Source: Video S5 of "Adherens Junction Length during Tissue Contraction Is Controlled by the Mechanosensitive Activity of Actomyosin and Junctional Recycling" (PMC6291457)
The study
The authors ask how cells of the amnioserosa, the tissue that contracts during Drosophila dorsal closure, control the length of their adherens junctions. They squeeze living embryos under a coverslip to stretch this tissue and film its response.

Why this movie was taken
It summarises the stretching experiments in computed form; it is not a raw recording. Cells expressing Sqh-GFP (myosin II) and Tomato-E-cadherin were segmented. At each time point, cell outlines and myosin intensity were scaled and averaged over many cells into one "scaled average cell". Left: WT (58 cells). Right: cells expressing Rab5DN, a dominant-negative Rab5 used to impair endocytosis (70 cells). The outer edge of each shape is the average cell boundary, where the junctions lie; the interior is the apical medial area. Colour shows relative myosin level, from black (0.75) to white (1.75); the exact normalisation is not stated for this movie. Time zero is stress application; the printed clock runs from 30 to 300 s, about 10 s per frame. No scale bar.

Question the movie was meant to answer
How is myosin distributed across the apical surface over time under stretch, and does this differ between WT and Rab5DN cells?

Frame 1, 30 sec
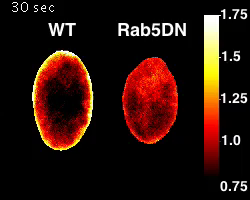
Amnioserosa cells form a thin, contractile sheet whose apical surfaces are bounded by E-cadherin junctions. Myosin II works there in two pools: a medial actomyosin network, which in other studies assembles in pulses and pulls the apex inward, and a junctional pool that tensions the cell borders. Junction length also depends on membrane and E-cadherin turnover, and Rab5 carries endocytosed material into early endosomes; other work found about 50% more apical membrane in amnioserosa cells expressing Rab5DN early in closure [PMC3077405]. The experiment stretches the sheet, then asks where myosin goes and whether that depends on endocytosis.

Thirty seconds after stress, the average WT cell holds its myosin mainly at or beside its junctions: Sqh-GFP averages about 1.55 along the boundary and passes 1.5 over about two-thirds of it, while the mid-apex lies near 0.8. The Rab5DN cell lacks this strong polarisation. Its rim is only about 1.1, and its medial myosin stays near 1.0, modestly enriched toward one end. Both maps average about 1.0 over the whole cell, so they show where each cell puts its myosin, not how much it has. Stretched WT cells are therefore probably loading their junctions with tension, a response that may need Rab5 activity. With no pre-stretch frame, though, the difference could predate the stretch. The Rab5DN outline is also smaller, which could reflect less stretch or smaller starting cells. Averaging hides individual pulses.

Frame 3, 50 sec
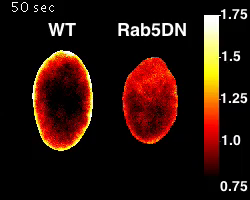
WT cells hold their myosin pattern from 30 to 50 s, so the junctional bias is not a brief spike that fades within 20 s. Boundary Sqh-GFP still averages about 1.55 and the central apex about 0.8. Junctional Sqh-GFP in another Drosophila epithelium recovers from bleaching on both second and minute scales, with some of it immobile [PMC10022687], so 20 s of persistence could reflect either continued recruitment or retained motors.

Rab5DN cells still keep more myosin across the medial apex, mostly toward one end. Their enrichment looks slightly more diffuse and their rim slightly clearer, at about 1.14, but these shifts are too small to call a redistribution. No population-wide medial pulse appears, although unsynchronised pulses would average out.

Both outlines are essentially unchanged. The study's companion average of WT cells does shrink when its cells contract, so the outline appears to follow apical area; these cells are probably neither contracting together nor stretching further.

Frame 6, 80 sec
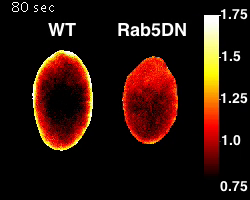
WT cells keep myosin at their junctions with no measurable change through 80 s: the boundary still averages about 1.55 and the medial depletion covers the same share of the apex, only with a smoother outline. The junctional bias has therefore lasted at least 50 s. Continued junctional recruitment or retention with weak medial assembly could maintain it, but these averages cannot show whether myosin moves from the medial pool to the borders.

Rab5DN cells are the ones that change, and they shift weakly in the WT direction. Their rim rises from about 1.14 to 1.18 between 50 and 80 s, on all sides of the cell, while the central apex falls from about 0.95 to 0.90. The enrichment that reached into the middle of the apex has drawn back toward one end, leaving a mildly depleted zone elsewhere. Impaired endocytosis evidently does not freeze myosin in place. A slow, weak version of the WT response could produce this change, as could shifting numbers of cells in a medial pulse. Why the enrichment favours one end remains unclear.

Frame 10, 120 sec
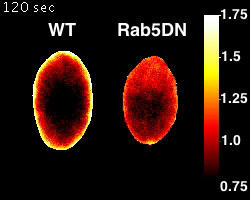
WT cells are beginning to reinforce their junction-biased state rather than relaxing from it. From 80 to 120 s the boundary climbs from about 1.55 to 1.59, the bright band along it broadens slightly and becomes more continuous, passing 1.5 over about four-fifths of the boundary, and the central apex stays near 0.8. The gain comes late, after a minute and a half, so it is unlikely to be only the immediate mechanical effect of the squeeze; gradual junctional recruitment or retention is a likelier explanation.

Rab5DN cells mainly lose medial myosin. Their depletion gathers into a darker zone around mid-apex, with its lowest level near 0.8, while the rim as a whole barely rises, to about 1.19. The boundary opposite the myosin-rich end is the strongest stretch, reaching about 1.4 in one small patch. Rab5DN cells can therefore lose relative medial myosin without building a WT-like junctional pool. Perhaps impaired endocytosis limits how junctions recruit or hold myosin, though the local peak could come from a subset of cells. Because values are relative to each cell's own mean, a darker centre need not mean an absolute loss.

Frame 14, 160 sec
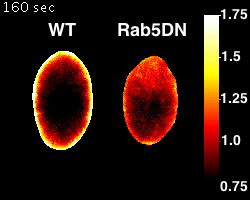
WT cells deepen the split between their two myosin pools. From 120 to 160 s the medial depletion spreads toward both ends of the apex, from about a third of its area to 37%. The junctional band climbs to about 1.63 on average and nears the top of the scale over about a fifth of the boundary, up from an eighth. Junctions are probably still gaining or retaining myosin as medial assembly stays weak. The map averages about 1.0 over the cell, so a rise at the rim would by itself make the centre look emptier.

Rab5DN cells polarise too, but weakly and unevenly. Their rim creeps up to about 1.21, on most sides, and the depleted zone deepens and extends toward the end opposite the enrichment. Meanwhile the myosin-rich end climbs to about 1.2. Myosin therefore still turns over or relocates when endocytosis is impaired, but it accumulates partly in the medial apex, and the junctions gain far less than in WT. A subset of cells could dominate this asymmetry.

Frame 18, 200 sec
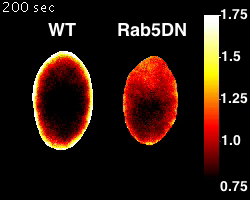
WT cells keep building their junction-biased state at about the same pace. From 160 to 200 s the part of the boundary near the top of the scale grows from about a fifth to just under a third, the rim average rises to about 1.66, and the depleted zone expands to about 41% of the apex. Recruitment or retention at the junctions therefore still seems to outpace loss more than three minutes after stress.

Rab5DN junctions peak instead. Their rim reaches about 1.23 at 180 s, the highest yet, and slips to about 1.20 by 200 s, while the myosin-rich end stays near 1.2 and the mid-apical depletion remains deep. Amnioserosa pulses in other studies recur every 1.5 to 6 min [PMC4656187]. A pulse shared across cells should show here: in the study's companion WT average, medial myosin surges from about 0.9 to 1.24 as the apex shrinks by about a third. The Rab5DN outline holds steady, so one shared contraction is an unlikely cause of its enrichment. A persistent medial bias, or a few bright cells weighting the average, fits better. Impaired endocytosis thus goes with a lasting lack of WT-like junctional enrichment, not merely a short delay.

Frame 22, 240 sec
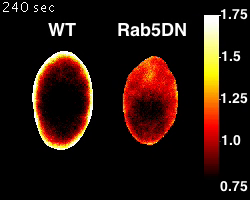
WT cells extend their junction bias further. Between 200 and 240 s the boundary near the top of the scale grows from just under a third to nearly half, the band thickens most at one end, and the depletion spreads to about 45% of the apex. The rim average gains only slightly, to about 1.68, so recruitment and loss may now be approaching balance, although saturation at 1.75 could hide a further rise. The bias has lasted 210 s, so the junctions probably keep renewing or retaining their myosin.

Rab5DN cells instead concentrate more myosin in the medial apex. Their enrichment, diffuse and near the border at 200 s, gathers by 240 s into a focus of about 1.25 lying clear of it, beside a mid-apical depletion that is now at its most extensive. Their junctions weaken meanwhile: the rim eases to about 1.18, and the end opposite the focus falls from about 1.28 to 1.22. Their junctional gain was therefore not held. Local medial network assembly could build the focus while junctions retain myosin poorly, but a few strongly pulsing cells could also produce it. The averages cannot show whether myosin moves between the pools.

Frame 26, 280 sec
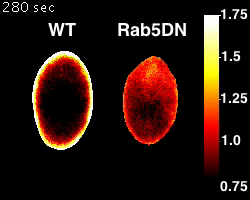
WT cells show no clear change from 240 to 280 s. Their junctional Sqh-GFP averages about 1.69, close to the top of the scale over nearly half the boundary, and the medial depletion stays at about 45% of the apex. The junction-biased state has now lasted 250 s and looks like a maintained balance of myosin recruitment and loss, as far as the capped scale can show.

Rab5DN cells let their weak polarisation relax. The mid-apical depletion becomes shallower and its darkest part roughly halves in area, while the rim eases to about 1.16 and the end opposite the focus falls to about 1.15. The medial focus stays near 1.25. It thus outlasts a brief flicker, but its myosin is not clearly transferred to the borders. One guess is that without normal endocytosis, junctions cannot remove excess membrane and E-cadherin, stay slacker, and so retain less tension-sensitive myosin; in the study's raw Rab5DN recording many junctions do stay wavy after the stretch. Different cells drifting out of phase would also smooth the average, and a difference present before stretch remains possible.

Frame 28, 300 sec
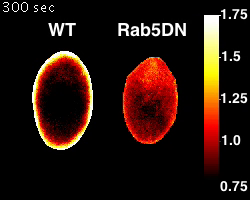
WT cells finish with their myosin still held at the junctions: from 280 to 300 s the boundary stays near 1.7 on average and the medial apex near 0.8. The bias has lasted 270 s, so the stretched junctions probably keep renewing or retaining motors rather than using up an initial burst.

Rab5DN cells keep relaxing toward a flatter pattern. Their medial enrichment stays near 1.2 toward one end and the rim near 1.16, while the mid-apical depletion goes on shrinking; its darkest part is now well under half of what it was at 240 s. The weak junctional polarisation that built up over the first three minutes has thus been partly lost.

Over the period shown, myosin is persistently junctional in WT, and weakly and transiently so in Rab5DN cells, which keep a medial bias. Endocytosis probably helps junctions stay taut enough to hold myosin, but without pre-stretch or unstretched cells, this movie cannot show that stretch caused the difference.

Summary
Amnioserosa cells divide apical myosin II between a medial network, which in other studies pulls the apex inward in pulses, and a junctional pool that tensions the borders. At 30 s after stress, the average WT cell already favours its junctions: Sqh-GFP averages about 1.55 at the rim and 0.8 mid-apex. This holds until about 80 s, then strengthens. By 240 s the rim averages about 1.68 and is broader, and the depleted zone has grown from about a quarter to 45% of the apex. From 240 to 300 s the pattern is nearly steady, with about half the rim close to the scale's ceiling.

Rab5DN cells polarise only weakly and do not hold it. Their rim climbs from about 1.1 to 1.23 at 180 s, then eases to about 1.16, while the mid-apical depletion deepens until about 240 s and then fades. Medial myosin persists toward one end, forming a focus of about 1.25 near 240 s. Probably, endocytosis removes slack junction membrane, letting junctions bear tension and retain myosin; the movie does not show endocytosis or tension.

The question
Myosin distribution differs clearly. WT cells become increasingly junctional: the rim is strong but narrow at 30 s, broader by 160 s, and at 240 and 300 s surrounds a widely depleted medial apex. Rab5DN cells show only a weak rim in the same frames and keep relative medial enrichment at one end, most focused at 240 s. The movie answers the descriptive question clearly for population averages between 30 and 300 s. It answers the causal question only partly: it has no pre-stretch or unstretched cells. The study's raw recordings, one embryo per genotype, help. WT cells show pulsing medial foci before the stretch, lose them after it and gain junctional myosin over about five minutes, whereas Rab5DN cells keep medial foci and wavy junctions on both sides of it. Each map averages about 1.0 over the cell, so absolute levels are not reported, and averaging hides cell-to-cell variation.

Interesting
First, WT junctional enrichment builds between about 80 and 240 s and broadens inward from the border. Slow junction remodelling could set this pace, or medial actomyosin could flow outward. The rise is clear; its cause is uncertain. In the raw WT recording, medial foci are already gone soon after the stretch while junctions are still gaining, which makes direct transfer from foci less likely. Photoconverting medial myosin, and FRAP at both pools, would separate flow from local recruitment.

Second, Rab5DN medial myosin favours the same end throughout. This could reflect planar bias along the cell or tissue axis, though alignment or a few bright cells could create it. WT cells also carry slightly more myosin just inside the same end, so the bias may not be specific to Rab5DN. I am fairly sure of the pattern and unsure it is biological. Per-cell maps registered to embryo axes, with bootstrapping, would test it.

Third, Rab5DN junctions gain myosin around the whole cell until about 180 s, then lose part of it. They may recruit myosin but fail to retain it. The rise is small, about 0.1 on the scale, and a subset of cells could dominate, so confidence is low. Single-junction tracking with laser ablation, with and without stretch, would show whether tension rises and falls alongside myosin.

